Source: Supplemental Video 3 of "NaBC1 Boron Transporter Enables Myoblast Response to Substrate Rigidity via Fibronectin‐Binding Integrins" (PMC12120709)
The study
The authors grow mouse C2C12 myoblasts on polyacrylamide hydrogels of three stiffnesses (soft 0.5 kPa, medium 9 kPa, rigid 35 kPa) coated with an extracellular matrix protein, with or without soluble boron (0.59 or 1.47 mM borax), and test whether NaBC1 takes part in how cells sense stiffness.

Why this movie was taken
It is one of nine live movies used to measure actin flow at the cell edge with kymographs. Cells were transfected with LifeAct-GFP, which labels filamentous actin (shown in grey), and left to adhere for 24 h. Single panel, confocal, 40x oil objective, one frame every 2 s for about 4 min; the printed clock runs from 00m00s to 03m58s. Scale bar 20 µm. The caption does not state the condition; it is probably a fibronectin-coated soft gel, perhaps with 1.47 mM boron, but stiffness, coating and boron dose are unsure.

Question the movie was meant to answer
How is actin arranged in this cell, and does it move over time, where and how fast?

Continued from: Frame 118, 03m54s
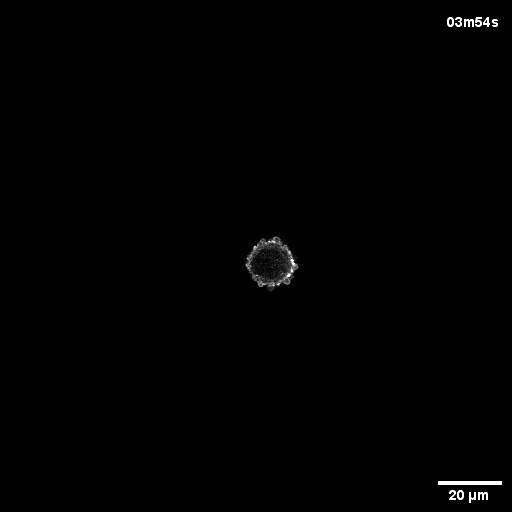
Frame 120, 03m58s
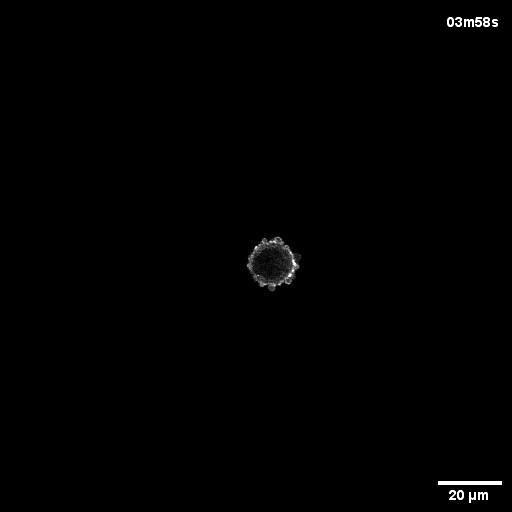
The cell ends the movie still round and blebbing, with a new bleb opening on its upper right flank as actin builds up in a slightly older one at the bottom. On the right, where almost nothing stood outside the shell at 234 s, a very faint haze at 236 s reaches about 2 µm outward by 238 s, still with almost no rim. Its edge moves at about 0.3 µm/s, and that speed with such low LifeAct signal fits freshly detached membrane filled with cytoplasm. The dim bottom bulge meanwhile gains a visible rim, as expected if actin is assembling beneath it. The lower-right bleb remains a distinct ring; the lower-left one looks more compact.

The whole cell shifts right by about 0.4 µm. Over these four minutes, cortical actin turns over locally with blebs lasting from seconds to over a minute, without spreading or sustained rearward flow. This fits weak force transmission to the gel, but doesn't identify a role for boron or NaBC1.

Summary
This rounded myoblast holds most of its filamentous actin in a cortex that repeatedly yields and repairs itself. Pressure probably pushes membrane off the cortex, actin reassembles beneath it, and contraction, probably by myosin II (not labelled), pulls the bleb in. LifeAct-GFP supports this sequence. Blebs appear as dim bulges before gaining bright rims, as on the right flank at 18–24 s and 92–104 s and at the lower right at 206–218 s. Many later compact into dense knots and draw back slowly, as at the lower right at 136–168 s and the upper right at 154–180 s. Lifetimes vary: a left-flank bleb seen by 12 s shrank to a knob by 62 s and sank into the shell by about 110–120 s, while others stayed rings for 15–40 s. Bleb sites moved around the outline, with a quieter spell around 160–178 s and many blebs again by 232–238 s. The cell rocked, shifted by a couple of micrometres and never spread. That fits weak adhesion, but the gel condition remains unsure, and rounding for division or cell damage isn't excluded. Two other movies of the set (Videos 1 and 2) also show round cells, the second with large blebs, whereas Videos 4, 6 and 9 show spread cells with stress fibres.

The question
The movie answers this partly. Actin forms a closed cortical shell about 13–14 µm across with bleb rims and bright knots, and no stress fibres or lamellipodium in this section (0, 62, 130, 190 and 238 s). It does move, but locally: most bleb edges advance at roughly 0.1–0.3 µm/s (fast at 90–94 s and 234–238 s, slower at 124–134 s) and draw back at about 0.03–0.06 µm/s (left at 32–62 s, lower right at 136–168 s, upper right at 154–180 s). I saw no sustained rearward flow, and bright cortical spots mostly keep their place around the outline apart from whole-cell turning within several degrees. Slow flow could be missed, because one section hides the cell's underside, and rocking (28–62 s) and changes of section (around 152, 162–178, 190 and 222–226 s) move or hide actin too. A kymograph here would mix bleb movement with whole-cell motion. One cell cannot show an effect of stiffness, boron or NaBC1.

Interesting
1. Blebs go out several times faster than they come back, and their lumen closes before the edge has returned (92–140 s on the right, 154–180 s at the upper right). Fast expansion and slower retraction is known in other blebbing cells (PMC7817837, PMC4632591). A compact knob isn't always the end: the bottom one re-opened between 44 and 72 s, unless the section moved. Fairly sure of the speeds, unsure of the re-opening. Test: image LifeAct with tagged myosin light chain in fast 3D, with and without ROCK inhibition.

2. New blebs open beside older blebs or dense actin (86–110 s at the bottom and right, 206–218 s at the lower right). At least two opened before their neighbour contracted, so weakened membrane–cortex attachment spreading sideways fits better than a neighbour's contraction. Low confidence, as blebs are crowded enough for chance. Test: compare bleb spacing with randomised positions, and image or perturb ezrin.

3. The cell turns back and forth by about 5–8° (28–62 s), suggesting a small or loose attachment. Fairly sure of the turning, because opposite flanks move oppositely; less sure of the cause. Test: track beads in the gel, image paxillin at the base, and compare gels of different stiffness and boron dose.

